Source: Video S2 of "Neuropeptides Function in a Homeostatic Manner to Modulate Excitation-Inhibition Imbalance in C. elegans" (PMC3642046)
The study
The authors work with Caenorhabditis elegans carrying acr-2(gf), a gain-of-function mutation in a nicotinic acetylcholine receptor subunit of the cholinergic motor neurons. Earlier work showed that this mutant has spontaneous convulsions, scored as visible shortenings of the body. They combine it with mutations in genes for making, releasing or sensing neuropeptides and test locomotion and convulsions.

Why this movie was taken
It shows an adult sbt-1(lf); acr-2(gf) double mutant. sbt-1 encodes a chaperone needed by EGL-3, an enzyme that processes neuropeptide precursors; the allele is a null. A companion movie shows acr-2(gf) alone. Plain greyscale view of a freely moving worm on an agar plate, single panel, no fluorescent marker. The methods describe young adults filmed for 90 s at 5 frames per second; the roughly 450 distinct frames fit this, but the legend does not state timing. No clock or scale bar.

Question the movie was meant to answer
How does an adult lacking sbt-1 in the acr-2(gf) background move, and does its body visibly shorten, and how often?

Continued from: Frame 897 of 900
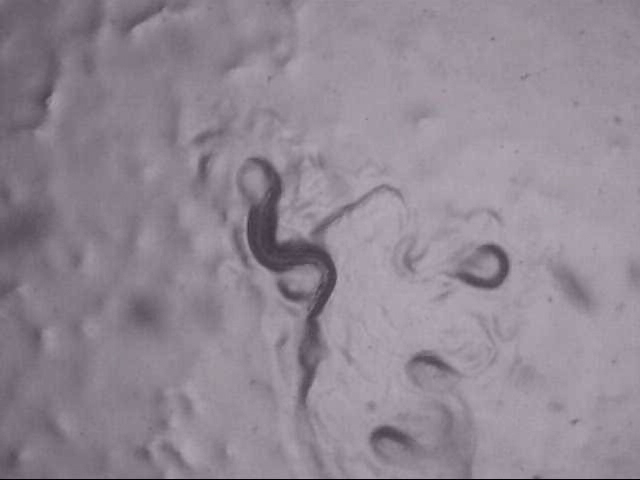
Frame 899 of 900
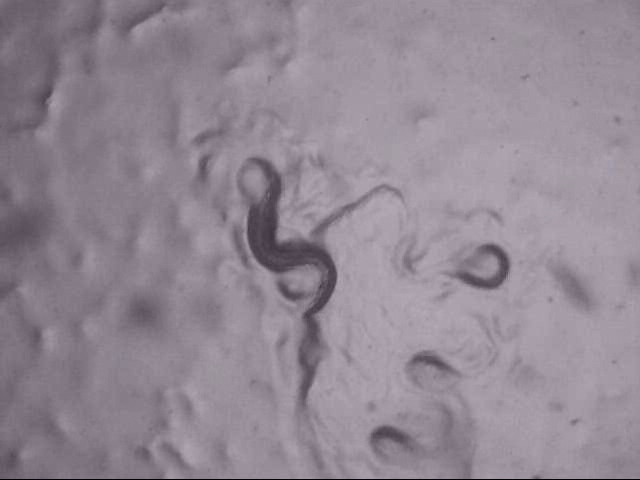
The adult bends its head farther toward the curved groove as the movie ends, and it may be entering another convulsion. The head tip swings toward the groove and the neck rounds behind it, so muscle on the groove side of the head and neck contracts, or the opposite side gives way. The tail bend has moved inward since about frame 889, a little over 1 s if the methods' timing applies, and the body looks a few percent shorter than at frame 871. The earlier shortenings began with this combination, but the movie stops before it can be confirmed.

Over the whole movie, this adult keeps its head muscles alternating, barely travels, and shortens weakly about five times, so convulsions persist without SBT-1. One animal cannot show whether SBT-1-dependent peptides normally raise or lower their rate. The trunk's held S between events also leaves open whether its cholinergic drive is low or merely balanced.

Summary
In a crawling worm, cholinergic motor neurons excite muscle on one side and drive GABA neurons that relax the other. In earlier work, acr-2(gf) upset this balance, so body muscles convulsed and the body shortened [PMC2787625]. Losing SBT-1 should leave EGL-3 processing many neuropeptide precursors poorly.

Over about 90 s (if the methods' timing applies), this adult keeps its S-shaped trunk and passes no clear propulsive wave along it, while the head bends repeatedly. Five times it shortens: both ends draw in within about 1–3 s as the head swings or curls, then the body lengthens over about 5–9 s. These begin near 12, 27, 41, 57 and 78 s, and reduce midline length by roughly 5–15%. A sixth may be starting as the movie ends. The head pull-back near 70 s is not a shortening.

The animal creeps headward by only about a tenth of its length, because the tail end recovers less ground than it loses.

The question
Largely yes for this animal. It moves very poorly: its head stays active, but the trunk holds its S and travels little (frames 1, 507, 717, 899). Its body visibly shortens about five times in 90 s, or a little over three times a minute: frames 121–145, 269–287, 413–445, 567–577 and 784–800. The second is the weakest and least certain. Head curling and the fading tail groove make each percentage approximate, but the tail bend and trunk move inward at the same moments. In the egl-3(lf); acr-2(gf) companion, an unfolded animal shortens by about 7–11% roughly every 10 s, with the same fast onset and slower recovery. The acr-2(gf) companion lies partly folded, so I could not score its length. Whether losing SBT-1 raises or lowers the rate needs more animals; other work shows peptides acting both ways [PMC7272019].

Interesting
1. The first four shortenings begin about 15 s apart, and the fifth 22 s later. Such spacing suggests slow build-up or recovery in the motor circuit rather than random triggers. I am fairly sure of the events, less so of the rhythm, with only four gaps. Longer recordings, with calcium imaging of cholinergic and GABA neurons, could test this.

2. Each shortening comes with a head swing or curl, yet the head also swings without one (frames 535–543 and 689–727). A head bend may trigger the cord, or the same drive may reach both. Confidence is moderate for the pairing, low for the cause. Silencing head motor neurons while tracking body length would separate these.

3. Tip and neck bend in opposite directions (frames 553–565), so head segments may be controlled separately. Confidence is moderate. Muscle calcium imaging and local silencing of head motor neurons could test this.

